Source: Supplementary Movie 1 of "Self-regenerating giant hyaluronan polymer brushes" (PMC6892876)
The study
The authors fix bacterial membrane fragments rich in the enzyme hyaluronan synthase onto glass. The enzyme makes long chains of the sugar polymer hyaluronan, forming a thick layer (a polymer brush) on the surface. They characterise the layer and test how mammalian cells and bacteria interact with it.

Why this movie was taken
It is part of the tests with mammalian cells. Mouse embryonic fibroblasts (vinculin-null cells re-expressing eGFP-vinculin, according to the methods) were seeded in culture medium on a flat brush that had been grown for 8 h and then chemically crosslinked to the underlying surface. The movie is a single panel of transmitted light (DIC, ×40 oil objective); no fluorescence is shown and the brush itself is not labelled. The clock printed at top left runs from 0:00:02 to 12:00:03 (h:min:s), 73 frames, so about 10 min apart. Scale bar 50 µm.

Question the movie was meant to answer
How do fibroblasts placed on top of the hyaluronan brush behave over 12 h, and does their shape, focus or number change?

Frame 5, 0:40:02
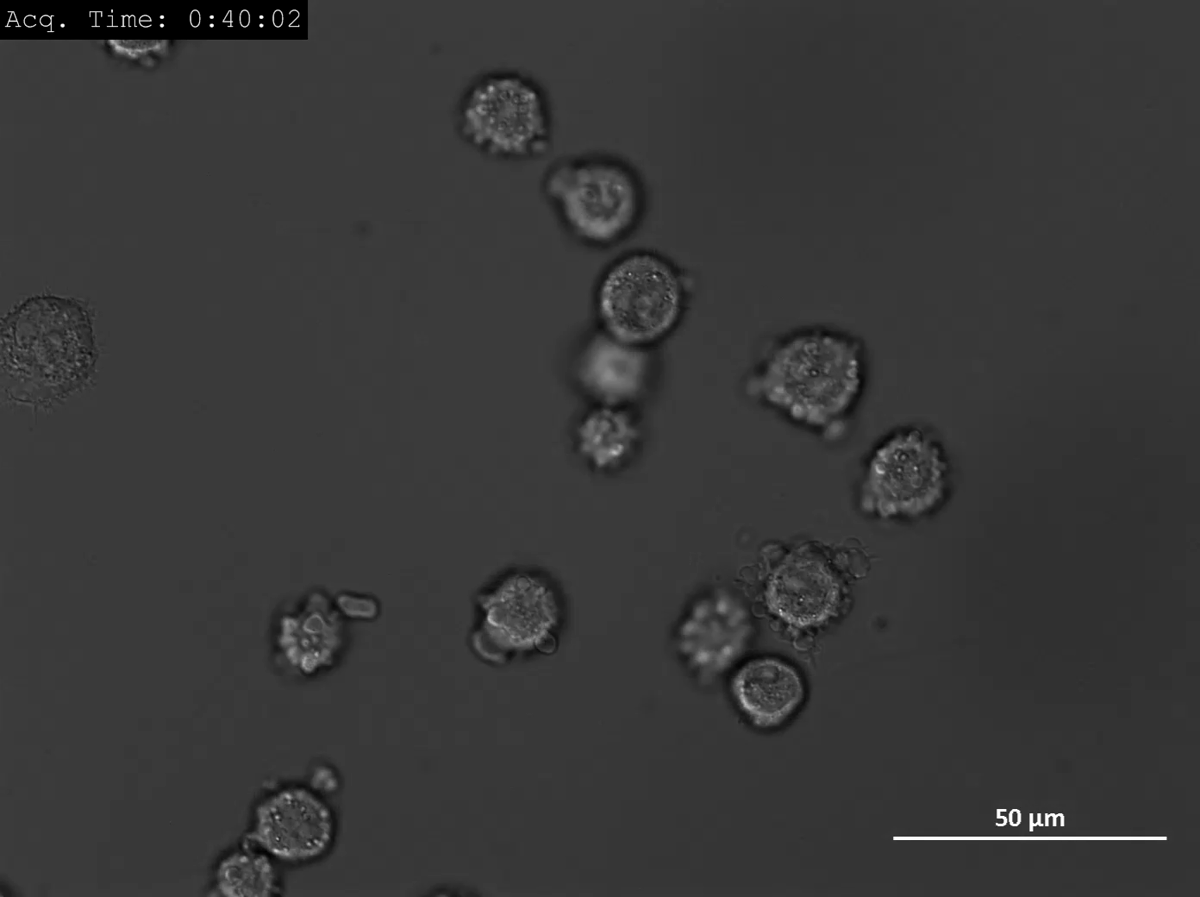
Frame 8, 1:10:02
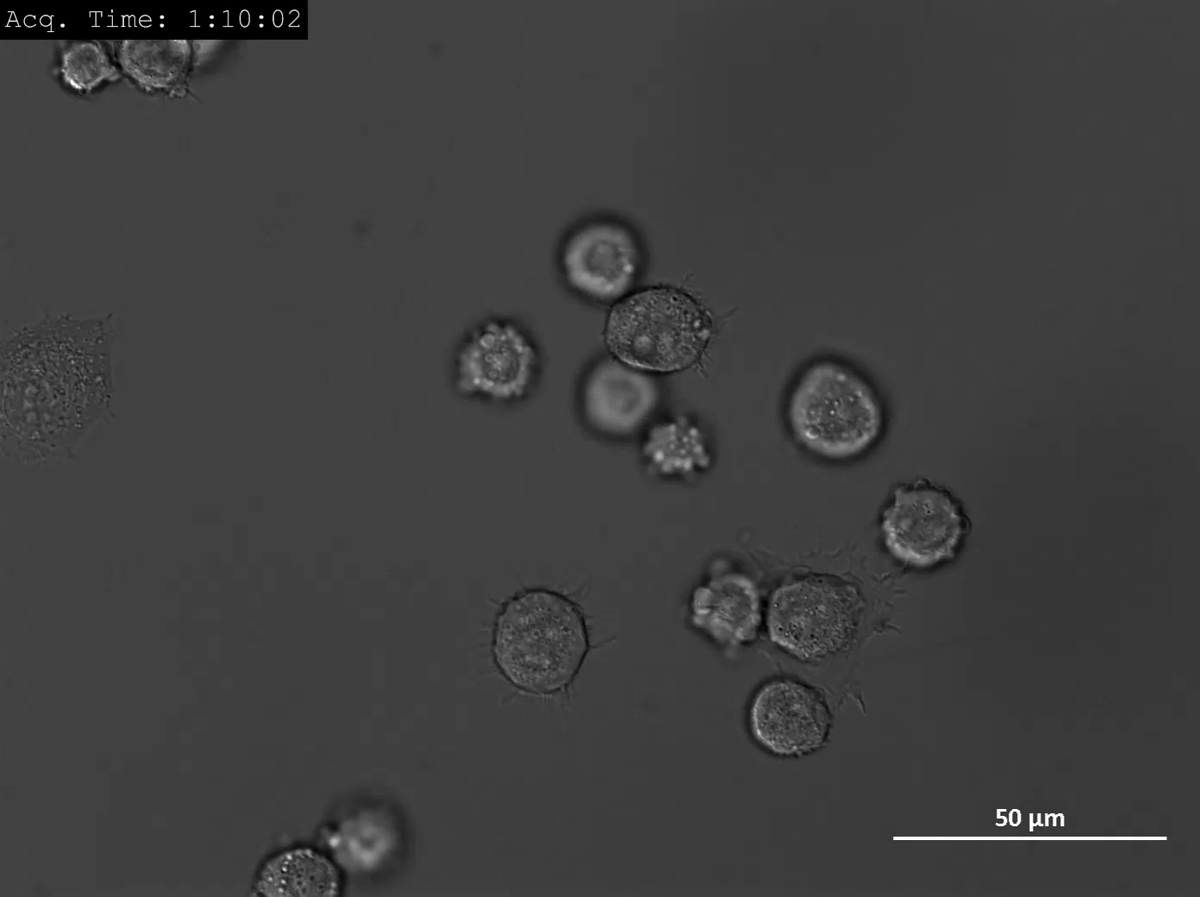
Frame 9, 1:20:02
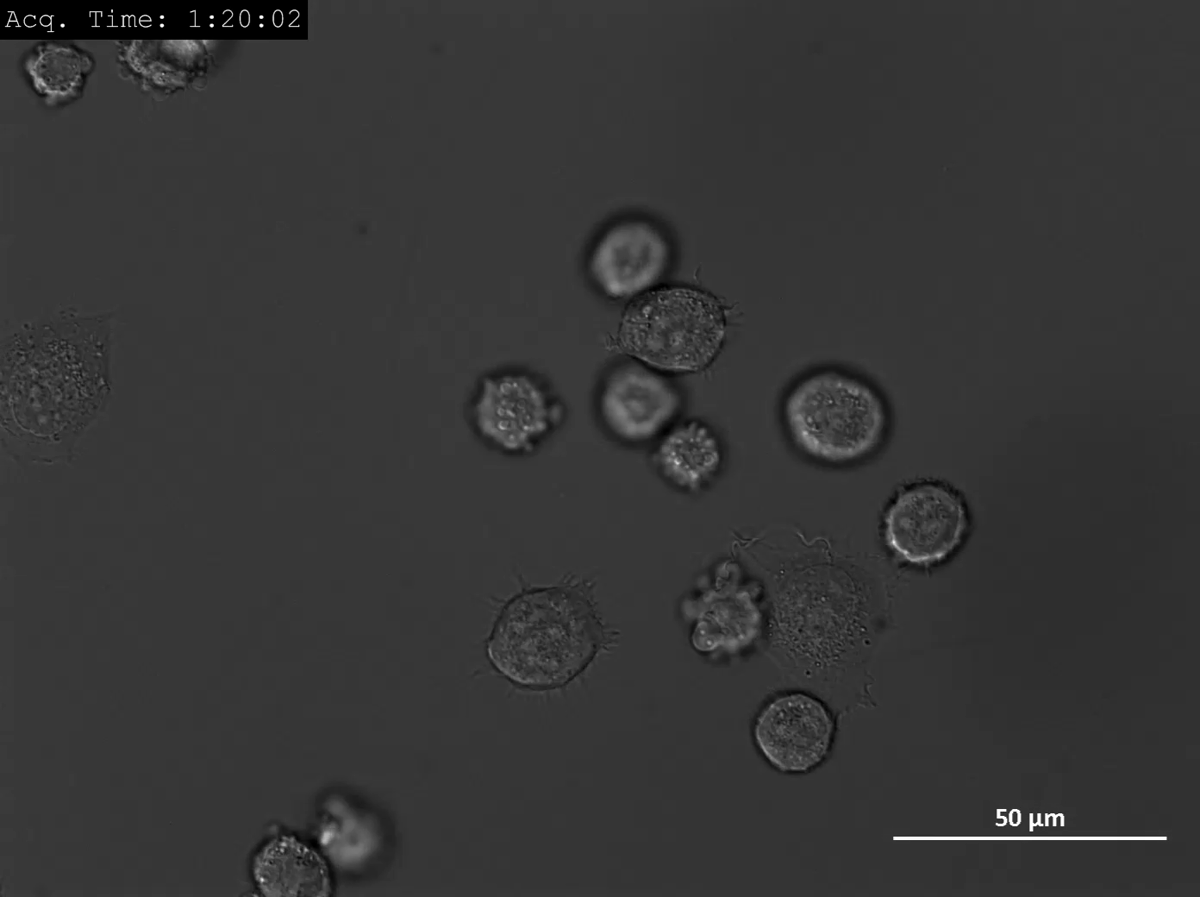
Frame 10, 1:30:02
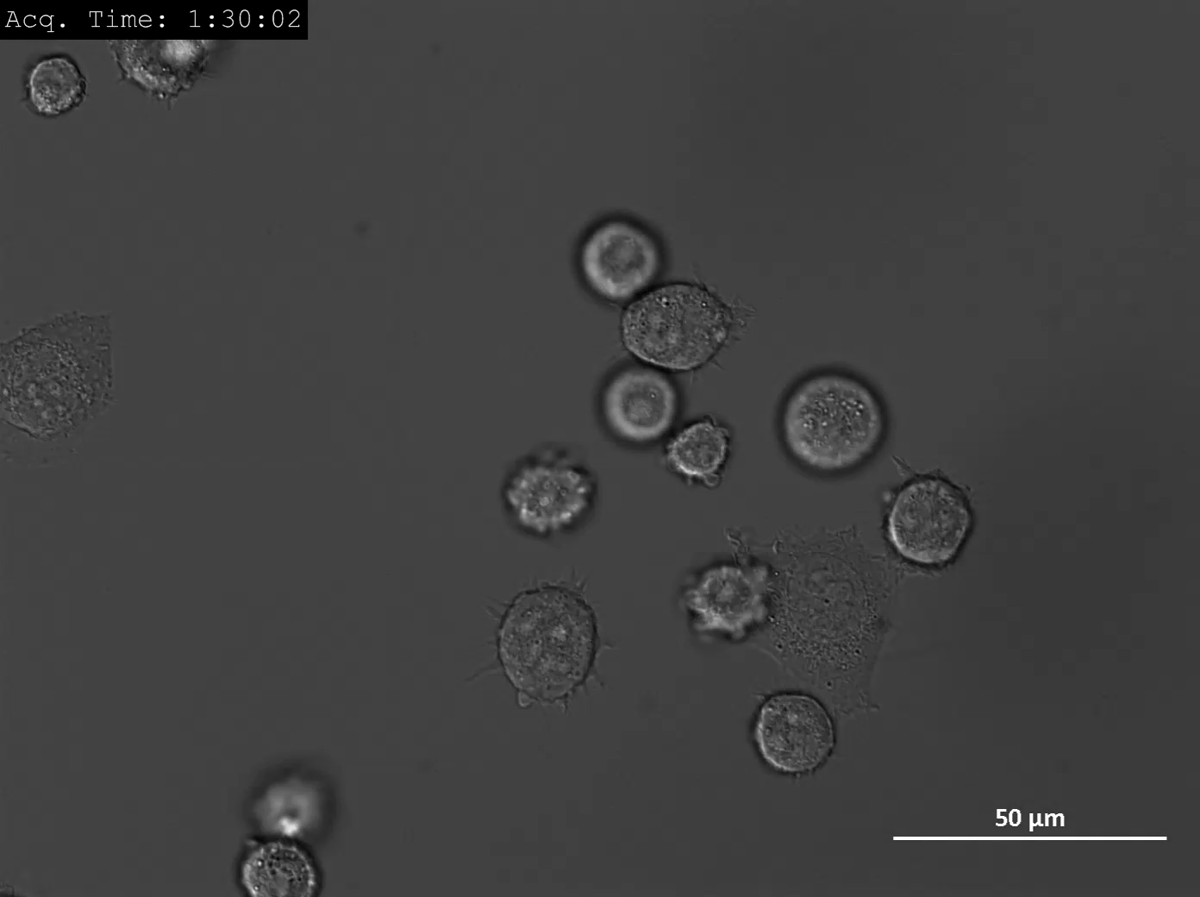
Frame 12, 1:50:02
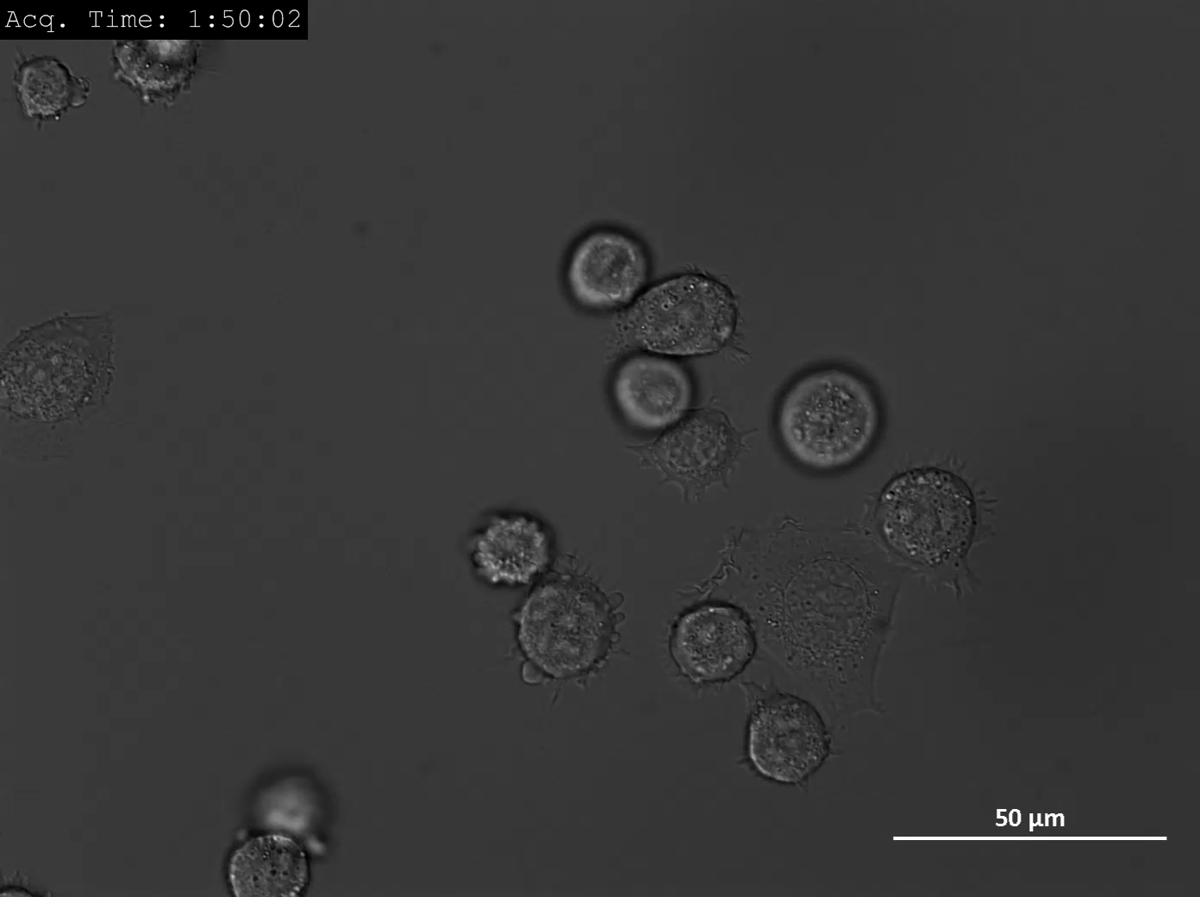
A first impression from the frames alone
Cells that recoil late respread within 10-20 minutes, although first spreading took about 40 minutes to more than 3 hours. Seen: freshly seeded cells wait from about 0:40 to beyond 3:00 before flattening. After three cells round up together at 8:30, at least two are flat and cornered again by 8:50, and the 18 µm sphere at 11:10 is about 30 µm wide at 11:20. Inference: something acquired during the first hours persists through detachment. It could be a property of the cell (rebuilt cortex, receptors recovered after harvesting) or of the surface (brush thinned, cleared or coated with cell-made matrix). If respreading is fast only on ground already occupied, the surface holds the memory, which would give an unlabelled readout of brush remodelling. Retained fibres to old anchor points could also speed return.

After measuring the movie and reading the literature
Faster late respreading of fibroblasts is not established
In this one film only 3 of 10 late recoiling fibroblasts flattened within 20 minutes, while 4 of 7 newly seeded cells flattened within 20 minutes once they began, so a memory of earlier spreading is not shown.

The test that would decide this cannot be run: every mapped late recoil lay on ground cells had already used (8 of 8), and the paper has no glass time-lapse. What follows is one field, 10-min frames and scoring by eye.

The reader saw that late recoiling cells flatten within 10-20 min whereas new cells took 40 min to over 3 h, and inferred a memory. The cited events are there. Three flat cells are pulled into a clump at 8:30 and two are flat by 8:50; the third recoils again. A compact fringed cell at 11:10, probably the previous frame's spindle, is flat at 11:20.

They are not typical. Of 10 late recoils followed, 3 were flat within 20 min. The other 7 took about 40 min to two hours, or were not flat when last followed. Of 7 newly seeded cells, 4 went from last halo to flat within 20 min and all within about 40. The early range is therefore mostly waiting before a fairly quick change, and part of its tail is two cells that later divide.

The waiting is real, and it speaks for the reader: every first spread needed at least 50 min from movie start, while three late ones needed 10-20. Compared as whole groups, however, the times do not separate (7 first, 8 late, p = 0.33). The reverse suggestion, that late cells are slower than the first transition (p = 0.08), is also unproven and biased, because late times include waiting. Two further slow late cells were found in the same round and are not in that test.

The likely reading is ordinary. Fibroblasts start asynchronously, then spread in a fast 5-20 min phase (PMC6310885), and the source reports access in 1-3 h followed by rapid adhesion. Quick late cells were already at the substrate, most with tethers or neighbours. That tethers help is inferred from division studies; here cells with processes or contacts could also stay domed.

Surface change remains possible. The source shows brush missing in places at 12 h (Fig. 6, Suppl. Fig. 15), and conditioned surfaces enlarge early spreading in other cells. Two sister cells, not flat earlier in the film, flatten on old ground within about 30 min of leaving a neighbour; recovery since harvest fits equally.

Seen: the events and the counts. Untested: brush, cell or fibre as cause. The claim covers these 17 cells only; the memory inference is unsupported, not disproved.

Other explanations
1. SURFACE MEMORY (brush thinned or coated). Seen for: end-point brush removal by 12 h; one pair that had not flattened before in the film leaves its neighbour and flattens on old ground within about 30 min, f39-44 (2 cells). Against: 5 of 8 mapped late cells were not flat within 20 min on ground at least 99% occupied. Untested: virgin ground, cleared brush. Probability that it shortens the wait materially: 0.3; that it alone explains the report: 0.05.

2. CELL MEMORY (recovery after harvest). Seen for: many early cells bleb. Against: S and M go from blebs to flat in 10-20 min. Harvest details not found in the methods read. Contribution to the wait: 0.3.

3. RETAINED FIBRES OR NEIGHBOURS. Seen for: tethers in the trio, fringe on R1. Known: retraction fibres guide respreading after division. Against: Q kept processes but stayed domed about 2 h, and V kept contact with a neighbour but stayed thick over an hour. So fibres are not sufficient. Contribution: 0.4.

4. MITOSIS in the over-3-h tail: two cells seen dividing; why they were round so long before is unknown. 0.7 for that tail only.

5. R1 is a different cell from the f67 spindle: 0.15.

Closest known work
NEAREST: PMC6310885 (opened, passages). Same: fibroblasts, MEF included, wait asynchronously, then spread in a fast 5-20 min phase and a slow 30-120 min phase. Differs: glass or fibronectin, no brush, no respreading after recoil. Left as new: only an anecdotal set of 10 late recoils on a hyaluronan brush, with no established speed difference.
PMC6892876 (source, opened): 1-3 h access, then rapid adhesion; recoil not treated.
PMC8257581 (opened, passages): cell footprints; larger early spreading on conditioned substrate. Same: surface-memory idea and reseeding test. Differs: MDCK and others, no hyaluronan.
PMC7614879 (opened, passages): retraction fibres guide post-mitotic respreading. Differs: mitosis, MCF10A.
PMC10165398 (opened, passages): adhesion loss causes rounding with fibres left behind over about 15 min. Differs: Accutase, HeLa.
PMC8042168 (opened, passages): TMEM2 removes substrate hyaluronan at focal adhesions. Differs: tumour cells, no respreading.
PMC7312511 (abstract only): hyaluronan coat in early adhesion of stem cells.

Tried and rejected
Footprint map: dilated, counts hovering cells, and all 8 mapped late cells fell on occupied ground, so there is no virgin arm. Automatic areas failed for touching cells (A, B) and near the scale bar (R1); not used for speed. Rim index: manual centres, contaminated by neighbours; detects clear first spreads in L, A, B, M and D, but fails in S, Rr and the trio. Log-rank permutation: not significant either way; small, partly non-independent sample, V and W omitted. My earlier wording that late respreading is not faster was too strong: the test shows only that faster is not established. Literature searches found no direct first-versus-later comparison on a hyaluronan brush.

